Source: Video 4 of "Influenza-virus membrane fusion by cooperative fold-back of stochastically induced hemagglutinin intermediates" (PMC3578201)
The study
The authors film many individual influenza virions on an artificial supported lipid bilayer in a flow cell, lower the pH, and time what each virion does. They compare viruses carrying different or mutated hemagglutinin (HA), the viral fusion protein. No cells are present.

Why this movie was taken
It shows recombinant A/Udorn/72 virus with its own wild-type HA at pH 5.5, for comparison with virus carrying X31 HA and with HA mutants. Virions are labelled with the lipophilic dye R18 at a self-quenching concentration; the dye brightens when it is diluted into another membrane (hemifusion, the merging of the facing lipid layers). The bilayer contains sialic acid receptors and a fluorescein label whose loss of signal marks the pH drop (t0). Low-pH buffer flows constantly, at 23°C. Single greyscale panel, 512 × 512 pixels; the illuminated area is about 160 µm across. The movie runs from t0 to 90 s in 91 frames, so about 1 s per frame (calculated), and plays at 20× actual rate. No printed clock or scale bar.

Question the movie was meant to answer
After the pH drop, do individual virions move or change in brightness, and if so when?

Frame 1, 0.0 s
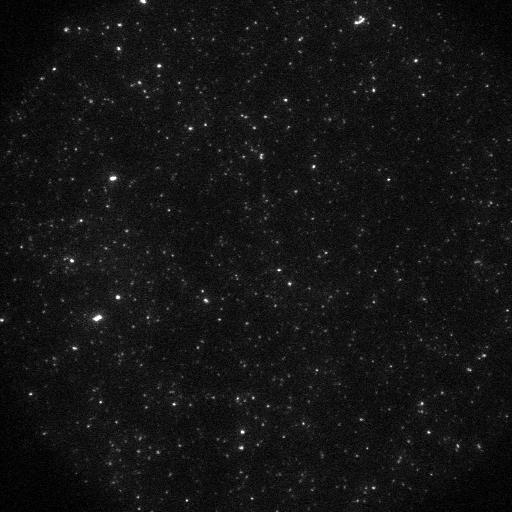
Each small spot is an influenza virion, or a few lying too close to resolve, held on a supported bilayer by HA binding sialic acid receptors. HA is a trimer: its HA1 heads grip the receptor, while HA2 carries a fusion peptide tucked away at neutral pH. From other work, acid, which the virus normally meets in the endosome, loosens the heads so that HA2 can extend and insert its fusion peptide into the target membrane. Several neighbouring HAs must then fold back together to pull the membranes into hemifusion. Each HA bond to a receptor is weak, so attachment depends on many at once, and a virion might shift as bonds break and re-form until inserted fusion peptides anchor it.

The experiment has just lowered the pH to 5.5, so the clock for Udorn HA starts here. Hundreds of virions are spread across the bilayer, most of them faint, as expected while R18 is crowded and self-quenched in the viral envelope. None shows a clear spreading cloud of dye that would mark hemifusion. The few very bright, sometimes irregular spots are probably virion clusters or heavily labelled particles, although earlier dequenching cannot be excluded. One frame cannot show whether virions are moving.

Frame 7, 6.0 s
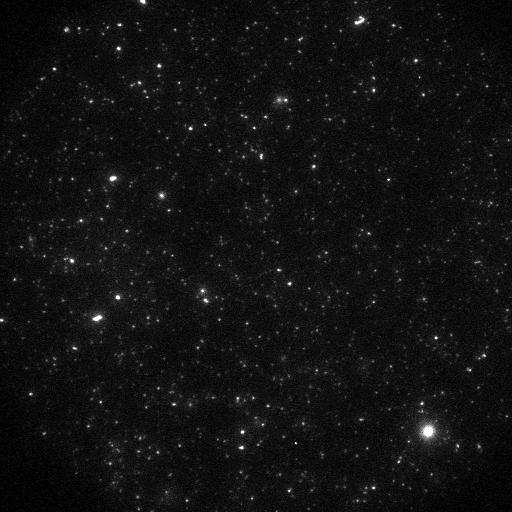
The first virions are now hemifusing after a lag of about 4 s, while most stay dim and in place. A virion near the lower edge flares at about 4 s and by 5–6 s has become a fading cloud, as expected when R18 escapes self-quenching and diffuses away through the bilayer. A previously modest, stationary spot flares at 5 s and gains a wide halo by 6 s. It is probably a cluster or a large particle carrying much dye. Several others brighten by 6 s.

The lag and scattered timing suggest that each virion waits for its own set of neighbouring HAs to extend, insert and fold back together; one activated HA is probably not enough. Lipid mixing alone does not show that a fusion pore has opened. Virions that have not flared show no clear displacement, so most remain firmly held, though these frames cannot separate receptor binding from fusion-peptide insertion. The background haze has also dimmed, consistent with fluorescein's response to acid.

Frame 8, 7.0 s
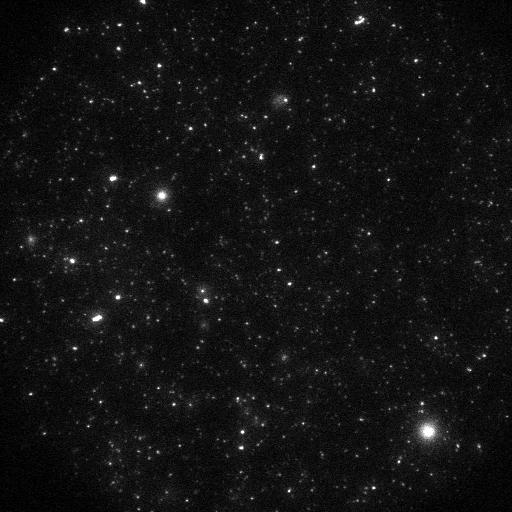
More virions are now reaching hemifusion, each on its own schedule. A spot that was modestly bright at 6 s, in the left half of the field, flares and gains a round halo, so R18 is probably escaping quenching and draining into the bilayer. A dimmer particle near the left edge has become a soft cloud, and a faint cloud appears below the close pair left of centre, where no distinct bright spot stood a second earlier. Once the membranes join, dye can therefore spread within about a second, much faster than the several-second wait for enough neighbouring HAs to act together.

In the upper centre, one of two adjacent spots has dissolved into a cloud while its partner stays compact. They share the same acid, so local pH alone is unlikely to set the timing. The large particle's halo has widened around a still-bright core, perhaps because its dye drains slowly or several clustered virions fuse in turn. Most virions remain dim, with no clear displacement.

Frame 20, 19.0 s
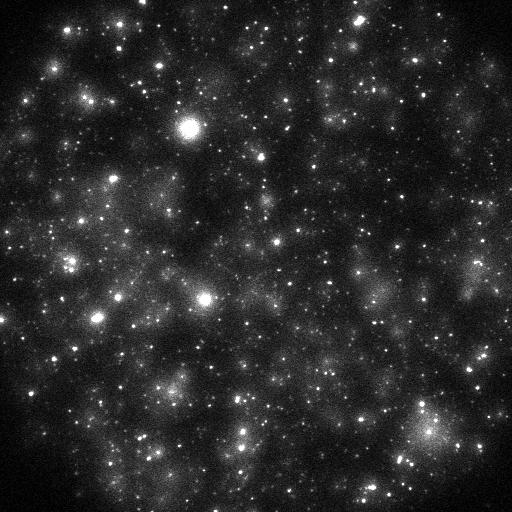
Hemifusion has gone from a few early events to a widespread process, as more virions assemble enough cooperating HAs. Dim virions beside the bright spot left of centre flare at 9–11 s, and by 15 s their clouds have merged into a haze. Fluorescein should be dim in acid, so the rising glow is probably R18 now shared with the bilayer. A lag followed by rising activity fits a multistep process better than one HA triggering each virion.

The virion that flared at 7 s is a cloud by 9 s and almost gone by 19 s. The large particle at lower right instead drains over more than 10 s, leaving a small core in a cloud roughly 20 µm wide, a spread plausible for lipid diffusion. Another particle, modest at 15 s, is intensely bright by 17 s and remains so, probably a cluster or heavily dye-loaded. Many compact spots have brightened without clear clouds, perhaps from slow dye escape. Traceable virions stay in place.

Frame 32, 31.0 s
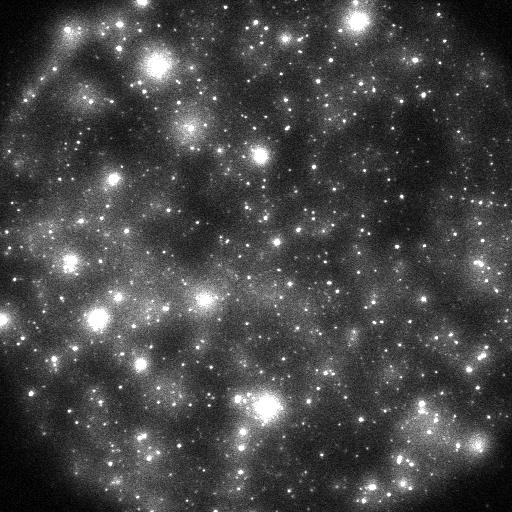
Hemifusion now runs on two clocks at once. Most releases are still quick: dim virions all over the bilayer brighten and fade to half or less within about 8 s, roughly 65 clear cases in these 12 s, so new groups of HAs keep completing. Large dye stores are fewer but more conspicuous. Near the lower centre, a particle that was inconspicuous at 19 s brightens by 21 s and grows into an intense core with a halo over about 8 s. Others flare from about 21 to 29 s. These are probably virion clusters, either fusing in turn or draining through a narrow membrane connection, with R18 brightening as its crowding eases. The particle that flared by 17 s fades to a small core within a broad cloud.

Small earlier clouds disperse while the general glow rises, as expected if R18 spreads through a shared bilayer. The darker patches gain signal too, so they are probably just far from the dye sources, although a sharp-edged glowing strip near the upper left may mark a bilayer defect. Many compact virions keep their positions without a cloud, so acid has not driven all of them to hemifusion.

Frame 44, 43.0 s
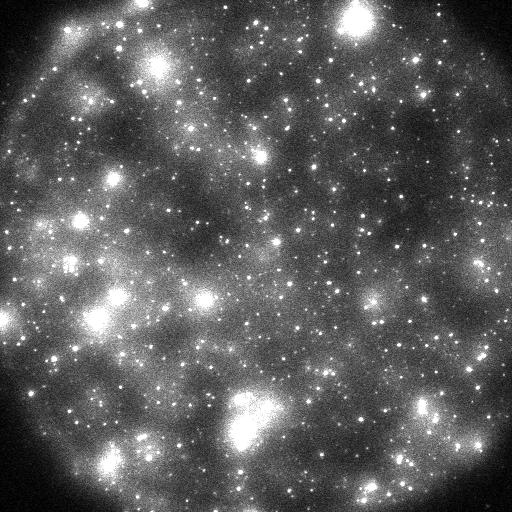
Virions are still reaching hemifusion more than 30 s after acidification, so the spread in waiting times is wide even under the same buffer. Near the lower centre, a particle beside the large fusing one flares by 35 s and becomes intense within a few seconds. Its other neighbour follows by about 41–43 s, as the first particle's core softens into a cloud. These particles lie roughly 10 µm apart, much too far for their HAs to cooperate directly, so the sequence is probably chance timing within a crowded group. Another particle at lower left flares at about 39 s.

Small, quick releases remain the commoner kind, at about the same rate as in the previous 12 s. A compact bright particle left of centre loosens into a cloud by 35 s and has largely dispersed by 41 s, while one right of centre flares at 37 s and softens into a cloud by about 43 s. The bilayer glow keeps rising as R18 is shared. Many compact virions remain in place without clouds, either still waiting or perhaps with too few productive HAs.

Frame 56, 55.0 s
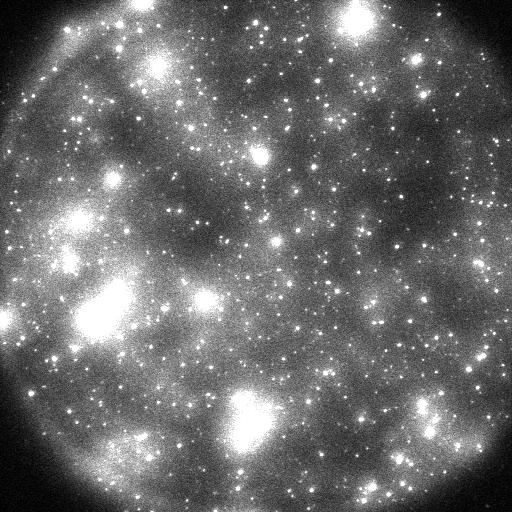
Hemifusion is now slowing: these 12 s bring roughly 40 clear quick releases, about half as many as the 12 s before. Those that do occur are as fast as ever. Below the bright particle left of centre, a dim virion flares by 46 s and is a fading cloud by 49–51 s. Another nearby flares at 50 s and has largely dispersed by 53 s. Near the upper right edge, a compact spot flares at 46 s and vanishes into a cloud whose half-brightness radius reaches about 4 µm within 4 s, a spread expected of lipid diffusing at roughly 1 µm²/s. The variable step is therefore probably assembling enough cooperating HAs rather than lipid mixing. Many compact virions are still present, so the slowing is not simply exhaustion of visible virions. Some HAs may have refolded without engaging the bilayer, a loss proposed from other work (PMC4755761).

The large pair left of centre instead brightens throughout, until its halos join. Their centres stay about 10 µm apart, so R18 is spreading, not the particles moving; saturation hides their cores. The lower-left particle that flared at 39 s has emptied into a broad cloud. Virions without clouds hold position, suggesting firm attachment without completed hemifusion.

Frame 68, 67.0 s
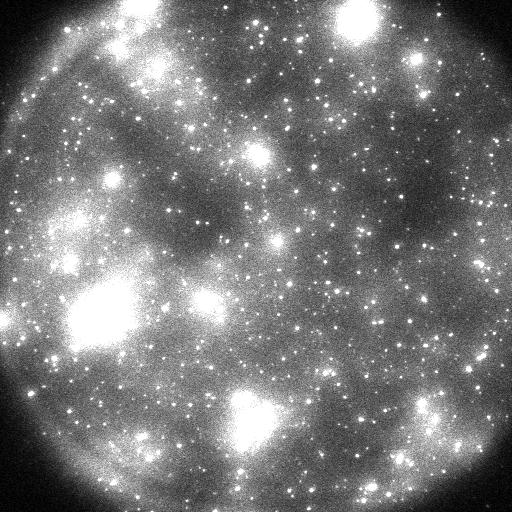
Virions are still reaching hemifusion more than a minute after acidification, but fewer do so: roughly 25 clear quick releases in these 12 s, about a third of the number at 31–43 s. Each late release remains fast. Two dim virions at the edge of the dark patch left of centre brighten by 63 s, loosen by 65 s and are faint clouds by 67 s. This again places the delay before lipid mixing, probably in gathering enough productive HAs, and virions with many competent HAs have probably gone first. A spot near the upper left flares by 57 s, stays intense to about 61 s, then softens into a cloud, so it probably carries more dye than one virion.

The large pair left of centre now glows as one widening mass. Its R18 is probably still escaping quenching faster than the bilayer can carry it away, although saturation prevents measuring how much remains. The smaller bright particle to its right gains a lobe from about 59 s, perhaps as an adjoining virion hemifuses. Many compact virions, including those inside the dark patch, stay in place without clouds, so firm attachment can outlast a minute of acid without visible hemifusion.

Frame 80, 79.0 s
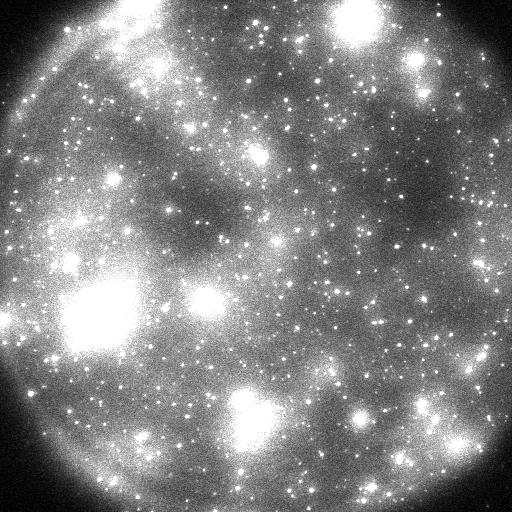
Virions and small clusters remain able to hemifuse more than 75 s into acid, though clear releases are now sparse, roughly 20 in these 12 s. At lower right, a compact spot that had held its place and brightness through 75 s flares by 77 s and has a halo by 79 s. Its HAs had therefore probably not all been spent or inactivated during the wait, and a productive group formed only then. A nearby particle goes through the sequence slightly earlier, intense by 73–75 s and softening by 79 s. Another toward the right edge brightens by 75 s and is a cloud by 79 s, while a small group right of the large lower-centre mass brightens by about 71 s and disperses.

The large mass on the left is still spreading slightly, so its R18 is not yet exhausted. One virion in the dark patch left of centre brightens at 78 s and gains a small halo, perhaps starting to hemifuse. The patch itself is shrinking as dye reaches it from its rim, so it probably lies far from dye sources rather than being walled off by a bilayer defect. Most other compact virions stay put without clouds.

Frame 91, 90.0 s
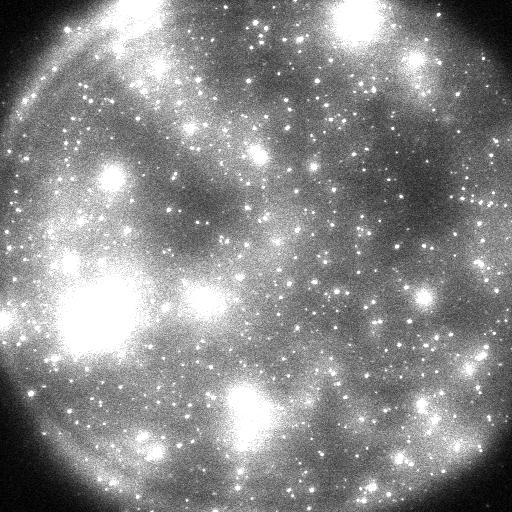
Virions are still crossing into hemifusion when the recording ends, so 90 s does not capture the full tail of Udorn waiting times, although releases are now few. Right of centre, a compact spot steady through 84 s flares by 86 s and has a halo by 88 s, probably because enough neighbouring HAs finally act together. The lower-right particle that flared at 77 s has meanwhile loosened by 81 s and is a faint haze around a small core by 86 s, its R18 diluted into the bilayer. A bright particle at left that had been steady or slightly fading starts to swell abruptly at 82 s and keeps growing to the end, so a large store or cluster can also wait more than 80 s before releasing dye.

The dark-patch virion stays brightened, with a halo, only until about 80 s, and by 82 s is compact again and as bright as before. Probably a dim companion hemifused beside it or it released only part of its dye. Most other compact virions hold their positions without clouds. Acid therefore changes brightness at scattered times without obvious movement. Whether the remainder are slow or lack enough productive HAs cannot be told here.

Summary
Influenza virions hang on the bilayer by many weak HA–sialic acid bonds. From other work, acid frees HA2 to insert its fusion peptide, and once several neighbouring HAs are inserted they fold back together quickly and cause hemifusion (PMC4755761). The fluorescein haze drops within 1–2 s, yet the first clear flare comes at about 4 s, so that lag is probably HA's own. A flaring virion becomes a fading cloud as R18 dequenches and diffuses into the bilayer. Releases are most frequent between about 10 and 40 s, then thin out several-fold: roughly 75 clear quick ones at 31–43 s, 40 at 43–55 s, 25 at 55–67 s and 20 at 67–79 s, with new ones still at 86–88 s. Late virions release dye as fast as early ones, halving in about 3 s, so the variable step probably precedes lipid mixing. Large dye stores, probably clusters, drain or brighten over tens of seconds, and the bilayer glow rises as R18 is shared. Many compact virions remain without clouds at 90 s. Content mixing was not labelled, so pore opening is unknown.

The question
Individual virions change brightness at scattered times: from about 4 s, several by 6–7 s, most often at 10–40 s, and rarely but still at 86–88 s. The 7 s frame shows early flares and clouds; those at 19 and 43 s show the busy phase, and 67 and 90 s the sparse tail. They do not visibly move. Only 1–2% of spots fail to stay put from one second to the next, even just after acidification, and persistent spots end within about 0.2 µm of where they began; spreading halos are dye. In the study's X31 movie, by contrast, many virions slip downstream in the first frames and then stop. So Udorn virions here are already held against the flow at t0, and no separate arrest step can be seen. Tighter receptor binding is one guess, longer settling before acid another. Brief excursions within a second and movement of the faintest virions would escape notice. An exact lag distribution, and the fraction that fuse, need single-particle traces.

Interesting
1. Neighbours in the same acid behave differently. At 7 s one of two adjacent particles is a cloud while the other is compact, suggesting timing is set within each virion, by chance or by its HA number and arrangement. Fairly confident. Test: compare lags of neighbours with distant virions, and reduce active HA with a fusion inhibitor.

2. The release rate falls while about three-quarters of the spots visible at the start still show a compact core. The remainder may have too few competent HAs, lose HAs that refold without engaging the bilayer, or have released dye too faintly to see. Some of these quiet spots also slowly brighten, by leak or by taking up dye from the bilayer. Low to moderate confidence. Test: longer recording, titrated inactive HA, and unlabelled virions beside labelled ones.

3. Large particles brighten for tens of seconds, and neighbours about 10 µm apart in the lower centre flare successively. Clustered virions may fuse in turn or share dye through a narrow connection; the sequence may be chance. Low to moderate confidence. Test: electron microscopy of the same particles, unsaturated imaging, and spatial statistics of fusion times.

